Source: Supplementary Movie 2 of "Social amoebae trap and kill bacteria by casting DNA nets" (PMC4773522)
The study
The authors let amoebae develop into multicellular migrating slugs, which contain phagocytic Sentinel (S) cells. They expose slugs or slug cells to bacteria or bacterial lipopolysaccharide (LPS) and ask whether DNA is released outside cells and what it does.

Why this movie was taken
Slugs were gently disaggregated into single cells and small clusters, then mixed with LPS, 1 µm green fluorescent latex beads and propidium iodide (PI). Green is the beads. Red is PI, which does not cross intact membranes; it is used here to stain extracellular DNA, and also stains nuclei of dead cells. Three stacked panels show the same field: transmitted light with green and red (top), green only (middle), red only (bottom). The outlined region and the arrowheads were added by the authors; signals were measured inside and outside the outline. Wide-field time-lapse at 22 °C, one frame every 5 min, clock 0 to 235 min. Scale bar 20 µm. The strain (probably wild-type AX4) and LPS source are not stated for this movie.

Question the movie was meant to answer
How are the beads and the PI signal distributed relative to the cells, and does this change over time?

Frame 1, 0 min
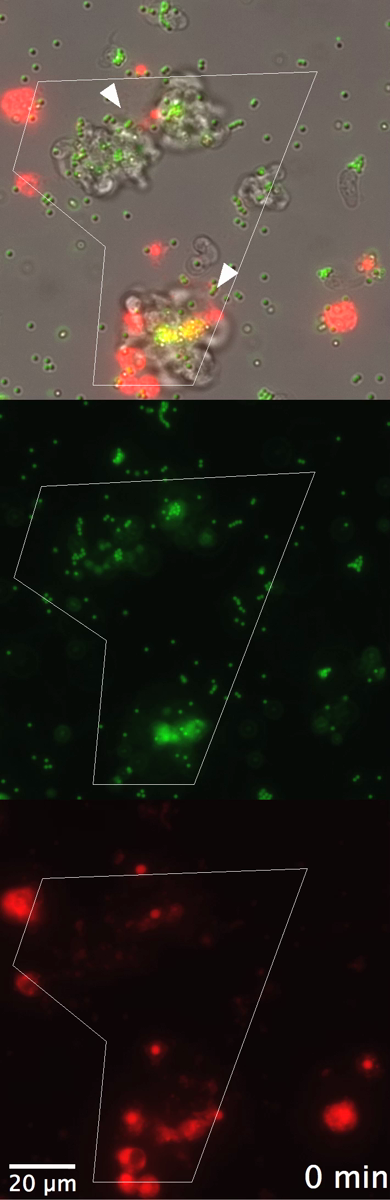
A *Dictyostelium* slug is a migrating body of mostly prespore and prestalk cells, with a small population of Sentinel cells that, in earlier work, take up bacteria and toxins and are shed with the slime trail, an innate-immune-like role. Here the slug has been broken into clusters and single cells and given LPS as a bacterial cue. The inert beads can be engulfed or stick to surfaces, while PI reports DNA that no intact membrane shields. The test is whether living cells put DNA outside themselves, as neutrophils do with extracellular traps, and whether particles collect there.

At the first time point, the cells remain in compact, multicellular clumps with a few loose cells nearby. Many beads lie singly or in short chains on the substrate, but others are already packed in groups on or in the clumps, so capture probably began before recording. PI is strongest in rounded, cell-sized bodies, most likely dead cells, some attached to the lower clump. That clump also carries an irregular PI-positive band overlapping its densest beads, whereas the upper pair shows only faint PI and a few spots. The band could be released DNA or debris from dead cells, and wide-field overlap cannot separate beads in phagosomes from beads held outside.

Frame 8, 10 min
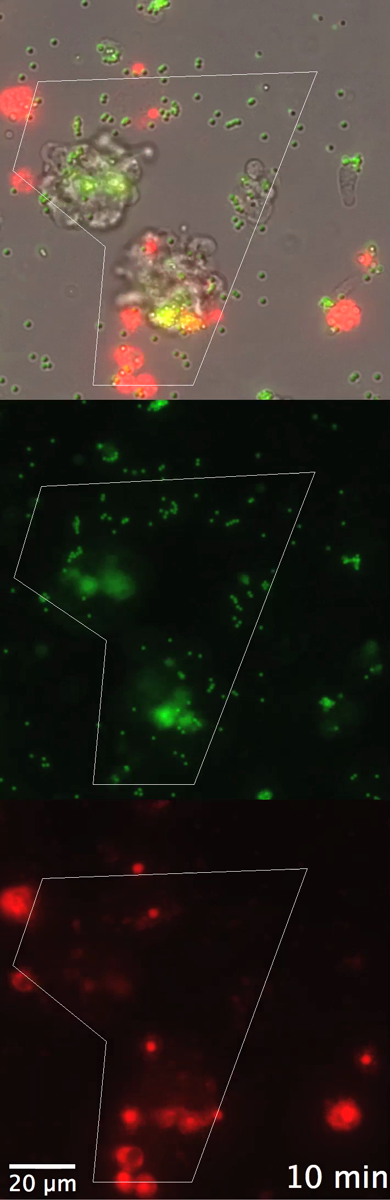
The clumps are behaving as living, cohesive tissue: within 10 minutes the cells crawl, round up together and begin to reaggregate. The two upper clumps are replaced by a single rounder one, already present at 5 min. They probably fused, although the 5-min sampling does not show the contact, and one could have drifted away. Slug cells are known to keep their adhesion proteins and cAMP chemotaxis, which would favour such rejoining.

The right-hand upper clump does not take everything with it. Where it sat, an arc of beads, scattered chains, a small PI-positive body and a faint PI smear stay on the vacated ground, so many of its beads were outside the cells, probably stuck to the substrate or to material left there. The beads that moved now sit in a few central masses in the new clump, with faint PI beside them. Cell movements could sweep surface-bound beads inward, and phagocytosis could contribute.

The lower clump has shifted toward the upper one, reaching another small PI-positive body and the place where a loose cell lay. The dead cells and the bead-rich PI band stay nearly in place, so the band is probably anchored to them or to the substrate. PI shows no clear local increase, so new DNA release is not yet evident.

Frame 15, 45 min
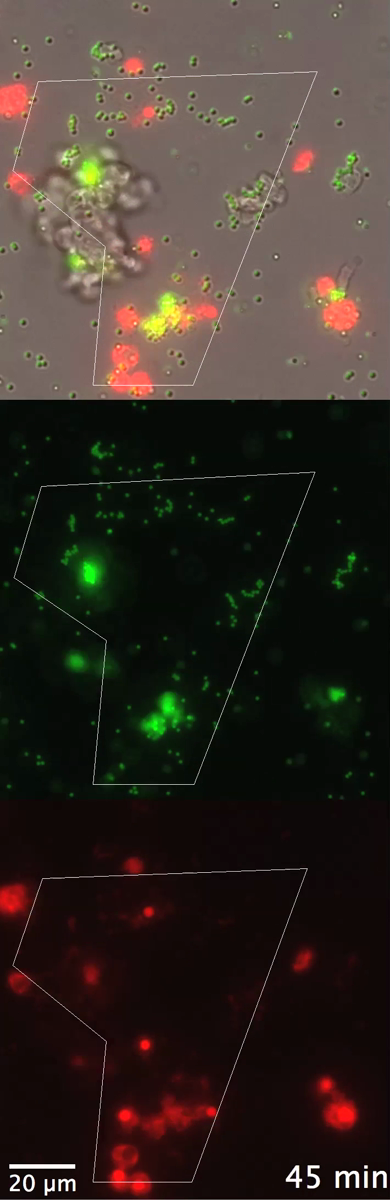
The two living clumps join, and in leaving, the lower one shows that its densest beads were not firmly inside it. It worked over the PI-positive band until about 35 min, made contact with the upper clump by 40 min, and by 45 min had pulled off the band. The beads and PI stay behind together beside the dead cells, which supports the earlier idea of anchoring. Beads in phagosomes would have travelled with the cells, so most here are probably stuck to extracellular DNA or debris, or held in dead cells. The band has become broader and patchier, perhaps through tugging by the crawling cells.

The joined clump still carries beads. In its upper part, diffuse groups have tightened into one compact mass with a small PI spot, suggesting DNA-associated gathering, though sharper focus contributes. Scattered beads outside the cells barely move, so gathering depends on cell contact.

Outside the outline, a single elongated living cell stretches between two dead cells. By 25 min the smaller one has come in from about 19 to 12 µm away, and it ends beside the larger with a bead mass and a PI-positive bridge between them. The living cell probably hauled it in. The other new PI-positive body outside the outline settled from above: it is a broad blur at 20 min and sharp at 25, so fresh cell death there is not shown.

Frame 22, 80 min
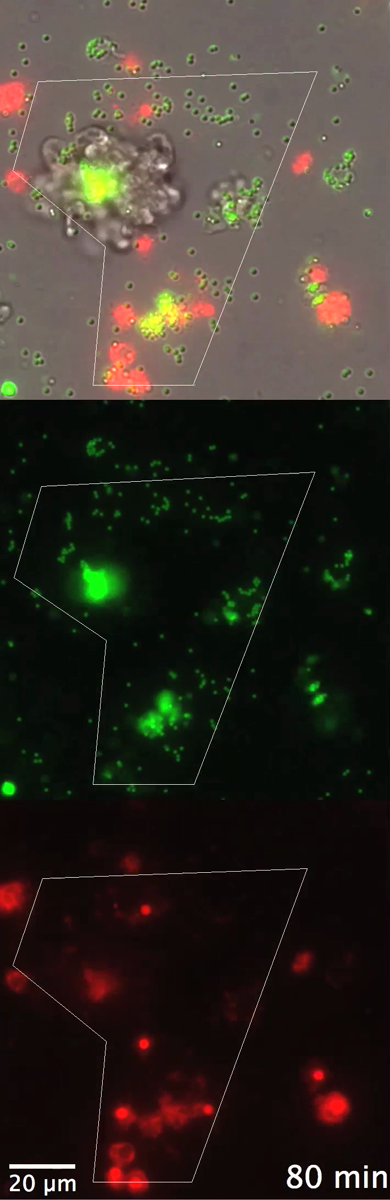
The cells have finished merging into one rounded aggregate by about 55 min, and they bring their two bead loads together. The lower load blurs as it leaves the focal plane, then reappears as a diffuse patch beside the compact upper mass at 65-70 min. By 75-80 min the two form a single larger, brighter cargo. Cells around it keep extending and shifting, so their crawling probably drives the gathering.

PI in this cargo spreads from a small spot into a broader, irregular patch. A bright free-floating bead object gives only a trace of PI, about a twentieth of its bead signal, against about a third in the cargo. Bleed-through alone therefore does not readily explain it, although densely packed beads saturate and make the comparison rough. The cargo probably contains extracellular DNA binding the beads, but an engulfed dead cell or carried debris remains possible, and new release is not shown.

PI in the abandoned band hardly changes, while a few more beads come to rest around it with no living cells there. One bead chain stays put even as cells spread over it, so contact, which I earlier stressed, is not sufficient. The small neighbouring cell group also draws its beads closer, without clear PI gain, and a lone living cell outside the outline is now ringed with beads on its surface.

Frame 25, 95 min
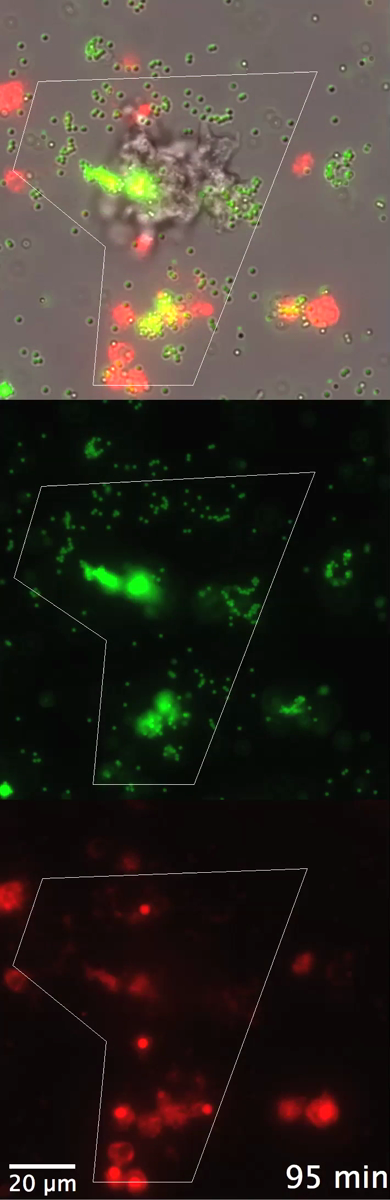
The aggregate moves on and joins the small neighbouring group, stretching its bead cargo as it goes. It stays rounded through 85 min and begins to shift by 90. By 95 min its cells have spread to the group and vacated the opposite side. There the cargo is drawn into a bead-packed strand, now mostly clear of cells, leading back to a compact mass still at the aggregate's trailing side. PI follows the same shape, a streak plus a spot, without getting clearly brighter.

This favours a sticky extracellular material, probably DNA, anchored at one end and pulled by departing cells, over beads in separate phagosomes. It suggests redistribution rather than new release, and DNA from dead cells remains a possible source.

The small group's bead gathering, noted earlier, was not lasting: its bright cluster blurs, returns, then loosens, while nearby chains stay put. The abandoned band is essentially unchanged.

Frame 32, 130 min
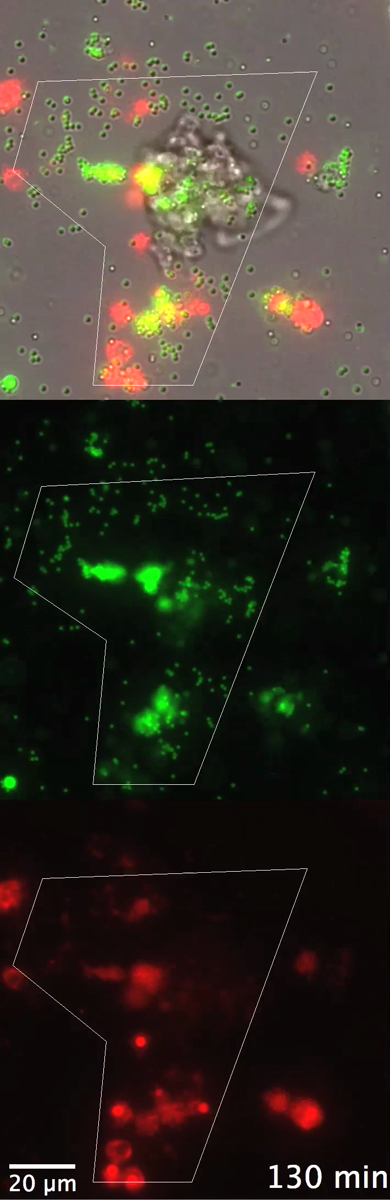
The living cells pull away from part of their bead cargo. They spread back over the strand by 105 min, then withdraw, stretching away from it by 115 and regrouping by 120. The strand's outer part stays in place, now separated by a gap from the compact mass at the aggregate's edge. A looser bead patch is drawn inward from that mass and breaks into small groups among the cells. This supports sticky, anchored material being torn by traction, though some inner beads could be engulfed.

PI now clearly rises beside the compact mass: a diffuse glow at 125 min, then by 130 a brighter patch with a rounded lobe at the cell margin, without a matching bead gain. The abandoned strand's PI does not rise. This could be fresh DNA release, but the rounded lobe and sudden onset fit equally well a cell that has just died or a dead one moved out of the aggregate.

Most cells remain PI-negative and motile, with a long projection extending at 130 min. The ground they vacated around the strand begins to collect loose beads although the aggregate has gone, so something adhesive probably remains there. The lower abandoned band is unchanged in beads and PI.

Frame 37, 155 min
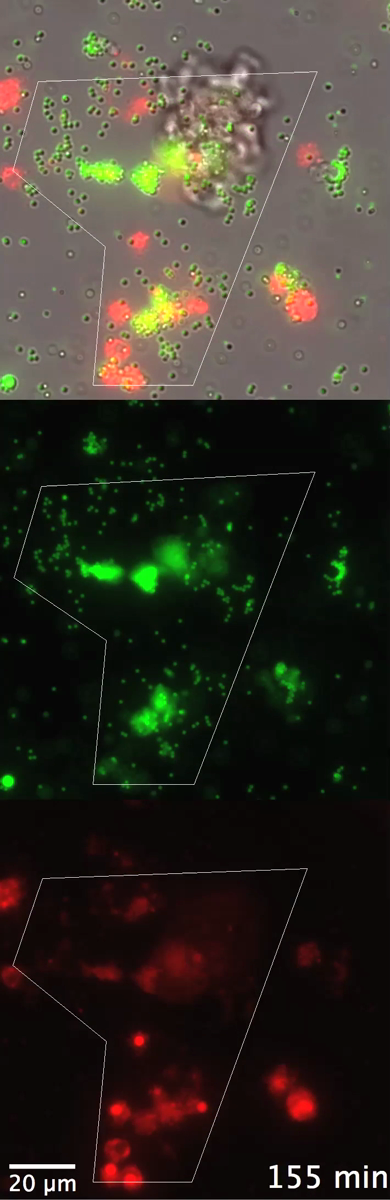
The aggregate's cells retract their long projection, pull inward and crawl away, leaving the compact bead mass behind with the abandoned strand. They also gather their inner beads again: the loose groups become a blurred patch beside that mass by 140 min, then a second mass pressed against it at 150. By 155 this second mass has moved off with the cells while the first stays put, so adhesion to the cells apparently wins for one load and anchorage for the other.

The PI rise I noted at 130 min now looks less like fresh DNA release. PI signal brightens beside the compact mass, appears as a rounded body above it at 140, then blurs at the aggregate's edge at 145. This is probably a dead cell pushed around by living ones. Without it, the compact mass keeps only weak PI, so part of their earlier overlap was probably coincidental.

By 155 min, diffuse PI lies beside and within the aggregate, near the second mass; extracellular DNA or the same body out of focus could explain it. Meanwhile loose beads collect faster on ground the cells have left, both beside the strand and around the lower band, where no living cells are at work. Settling beads are therefore probably caught by material already there.

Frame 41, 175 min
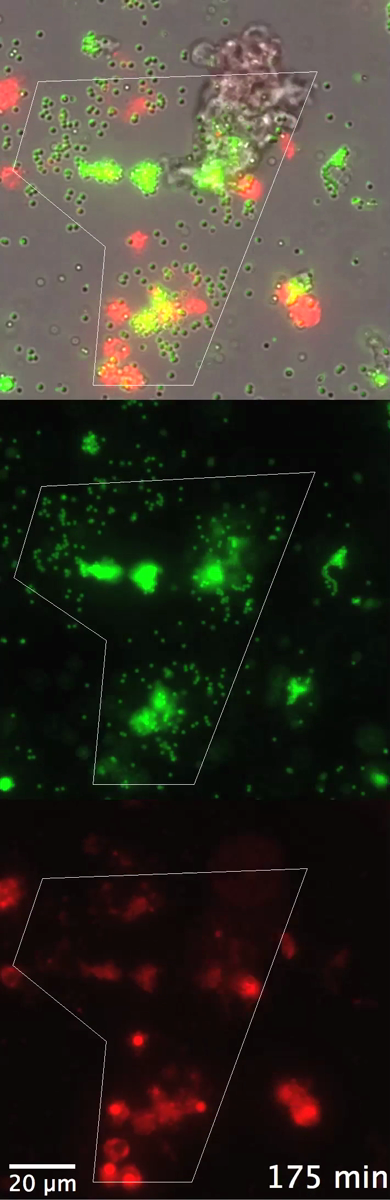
The aggregate crawls farther from the abandoned masses and becomes polarised, with living cells extending ahead and the bead cargo trailing at its rear. It first spreads sideways at 160 min, then shifts away and elongates by 175. The second bead mass sharpens as it returns to focus at 165 and follows the cells, while looser beads stay distributed through the aggregate's rear half. Some of these could be engulfed.

The diffuse PI I left open at 155 min was probably mostly a dead cell out of focus: the glow persists at 160, then fades as a sharp, cell-sized PI body appears beneath the second mass at 165. This body carries beads and is moved along with the cargo, so the living cells tow debris as well as particles. A second, broad PI disc lies at the side of the aggregate at 165 and over its leading end at 175. Its round, even shape and few beads suggest another dead cell riding above the focal plane rather than DNA in the leading cells. The second bead mass itself has only weak PI.

The abandoned strand, compact mass and lower band keep their shape and PI nearly unchanged, consistent with lasting anchorage without clear new release. Single beads continue to settle around them.

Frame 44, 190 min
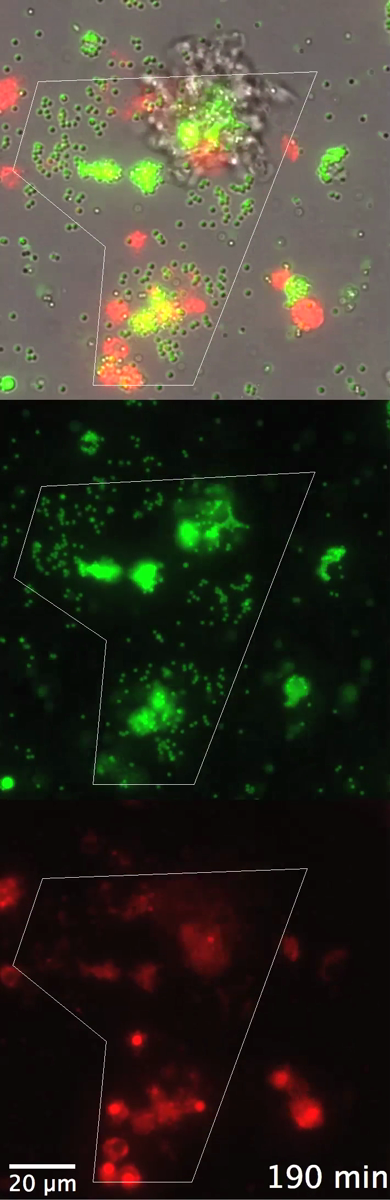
The aggregate loses the polarity I described at 175 min: its cells round up and draw the trailing cargo inward, so that elongation was transient. The second bead mass and the dead cell beside it blur together at 180-185 min, probably lifted among or over the cells. By 190 the mass is sharp again inside the aggregate, while the dead cell probably remains as the broad, out-of-focus PI glow beneath it. A second glow, over the leading end at 175-180, lies over the opposite side at 185, so at least two dead cells are probably carried. Neither spread need be fresh DNA release.

The looser beads become a branched, pointed network at 190. Sticky material stretched by the cells could do this, as could beads packed between cells; no matching PI strand favours DNA. Bead chains on the vacated ground stay behind, so pickup is again selective.

Outside the outline, the lone living cell is still at work: its pale body fills the hollow of a bead cluster that bends around it as it moves. The cluster has only faint PI, so one PI-negative cell can gather a dense bead coat with little DNA signal. The anchored masses hold still while loose beads continue to settle around the lower band.

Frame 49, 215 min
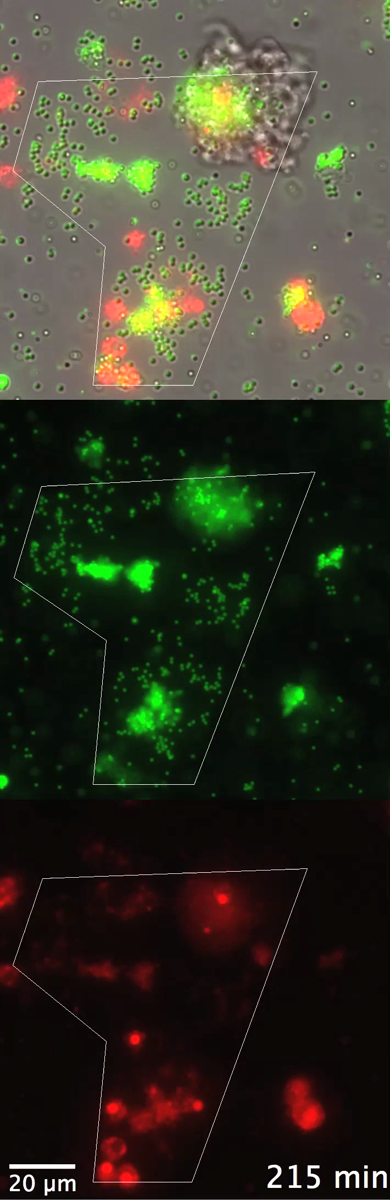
The living aggregate tightens into a thicker mound as it shifts away from the abandoned masses, heaping its cargo within or on itself. The bead network I described at 190 min is already crowding together at 195, then merges with the second mass into a broad, blurred cap by 205, with single sharp beads scattered through it. A network lost so quickly could be flexible extracellular material folding up, or simply beads rearranged between crawling cells.

PI resolves into two rounded bodies and a fainter third patch at 195 min, then becomes a round halo matching the blurred bead cap. This suggests dead cells or debris lifted out of focus rather than DNA spreading. A compact PI spot persists within the cap from about 200; it could be a dead cell's nucleus or clumped extracellular DNA.

By 215 the cells have also drawn in a small PI-positive body from beside the group. Outside the outline, a bead-coated pair of dead cells folds together. A pale, PI-negative outline appears against its bead mass at 195 min, so a living cell probably remains there and could do the folding, although drift is possible. The anchored masses and the lower band's PI remain unchanged, while more loose beads come to rest around the band.

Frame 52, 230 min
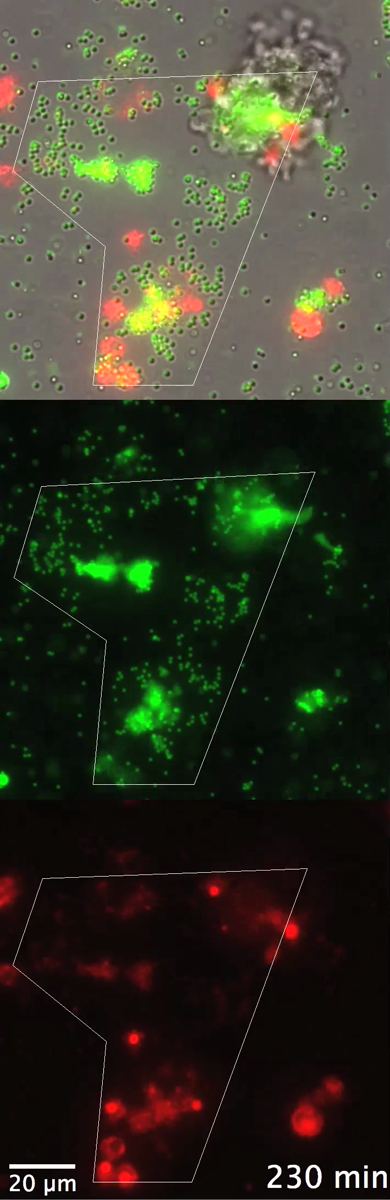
The living aggregate keeps crawling away from the anchored masses, re-sorting its cargo as it goes. The PI halo slides out from under the bead cap at 220 min and gives way to a bright, cell-sized body at the aggregate's margin by 225, supporting a dead cell out of focus rather than spreading DNA. The compact spot barely moves as the cells shift past it, ending at their trailing edge with few beads. It is therefore probably a separate dead cell, not clumped DNA binding the cap.

By 230 the cap's beads condense into a dense mass with a tapered tail, overlapped near its base by a PI streak joined to the bright body. This fits sticky DNA, perhaps drawn from that dead cell, more than beads in separate phagosomes.

The tail points toward the bead coat of the lone living cell outside the group. That cell is visible under its beads until 220 min, the aggregate touches it at 225, and by 230 only beads are seen, some drawn out in a strand toward the aggregate. The cell has probably joined the others, pulling part of its coat along and leaving the rest.

Outside the outline, the dead pair separates again while beads still bridge it. The anchored masses are unchanged.

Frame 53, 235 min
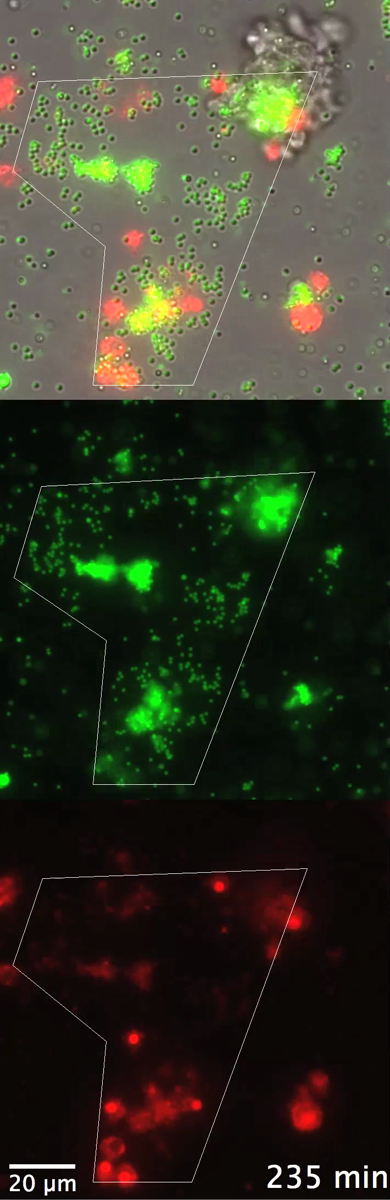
The living aggregate gathers its cargo inward again within five minutes. The tapered bead tail collapses into a broad, blurred mass, while the PI streak gives way to a glow around the bright, probably dead cell. I read that streak too strongly as DNA at 230 min: recoil of a flexible tether fits, but so do beads and a dead cell shifting through focus. The bead coat left by the lone cell folds up compactly with no cell visible inside it, as though the aggregate's traction had been released.

Outside the outline, the dead pair draws slightly closer with its beads. This is reversible motion, as a crawling cell, an elastic linker or drift could produce.

The anchored masses are unchanged. Over the movie, motile cells gather beads, tow some and abandon others in stable clumps, and loose beads collect on the ground they vacate: about 250 resolved beads lie inside the outline now against about 90 at the start. Sticky material outside the cells explains this well, and PI overlap makes extracellular DNA a plausible part of it. Dead cells supply much of the PI, however, and active release by living cells, or its dependence on LPS, is not shown here.

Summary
Disaggregated slug cells, mixed with LPS, reassemble into a crawling aggregate that collects, tows and sheds particles. At 0 min the living clumps already carry beads, and the lower one lies on a PI-positive, bead-rich band among dead cells. The two upper clumps give way to one by 5 min, probably by fusion, leaving beads and a PI smear on the vacated ground. The lower clump joins it by 40-45 min, abandoning the band, and by 80 min their bead loads form one compact cargo with an irregular PI patch. As the aggregate moves on, the cargo stretches into a strand by 95 min. The cells leave the strand and a compact mass behind by 155 min, while a second mass travels with them. From 165 min this load includes a probable dead cell, and the cells repeatedly spread and regather it until 235 min. Crawling traction on sticky, partly anchored material best explains this, with phagocytosis of some beads possible. Extracellular DNA is a plausible part of that material, but its release by living cells was not seen.

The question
The movie answers in part. Beads become concentrated where cells have been: bead signal inside the outline rises about 2.5-fold against 1.5-fold outside, and resolved beads go from about 90 to 250 inside and from about 50 to 90 outside. They lie in masses on the cells, in abandoned masses, and increasingly as single beads on vacated ground. PI is strongest in dead cells throughout. Weaker, irregular PI overlaps the lower band throughout, the main cargo at 80 min, and the strand and compact mass afterwards. In the lower band it is far too strong, relative to the beads, for bleed-through; in the strand and compact mass it fades after 95 min, and bleed-through from saturated beads could supply part of what remains. With dead cells masked, PI above background inside the outline roughly doubles by 120-150 min and then levels off, while outside it changes little. The lower band's PI stays flat and much of the rise moves with the aggregate, where dead cells out of focus explain at least part of it. Sentinel cells have been reported to build DNA traps mainly from mitochondrial DNA, without immediate death (PMC4937021); faint PI beside PI-negative cells would be compatible with that, but does not show it. Without an untreated control, the LPS effect remains untested, as does bacterial killing.

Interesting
First, loose beads go on collecting for hours on ground the cells have left. Around the lower band, abandoned at 45 min, they rise from about 26 to 70 by 235 min, mostly with no living cells there. The cells therefore probably leave an adhesive deposit that catches settling beads. I am fairly confident of the accumulation, but not whether the deposit is DNA, slime or cell debris. Adding differently labelled beads after the cells leave, with and without DNase, and a cellulose stain would separate these.

Second, the aggregate abandons some bead masses and keeps others, which could be a way of discarding trapped particles. I am confident of the selective loss, but not its function. In the paper's companion movie of disaggregated slug cells, a PI-positive streak is likewise drawn out behind a crawling aggregate, which supports traction on PI-positive material. Confocal imaging could separate engulfed from external beads.

Third, single living cells handle particles alone. One ringed itself with beads from about 35 min and probably joined the aggregate at 225-230 min, leaving much of its coat behind. Another was stretched between two dead cells as they came together by 25 min, and a pale outline seen intermittently up to 195 min suggests a cell stayed there. Its crawling could explain why the pair keeps folding and separating, although an elastic DNA tether or drift remains possible. My confidence is moderate for the cells and low for the tether; faster imaging with a membrane label, before and after DNase, would test it.

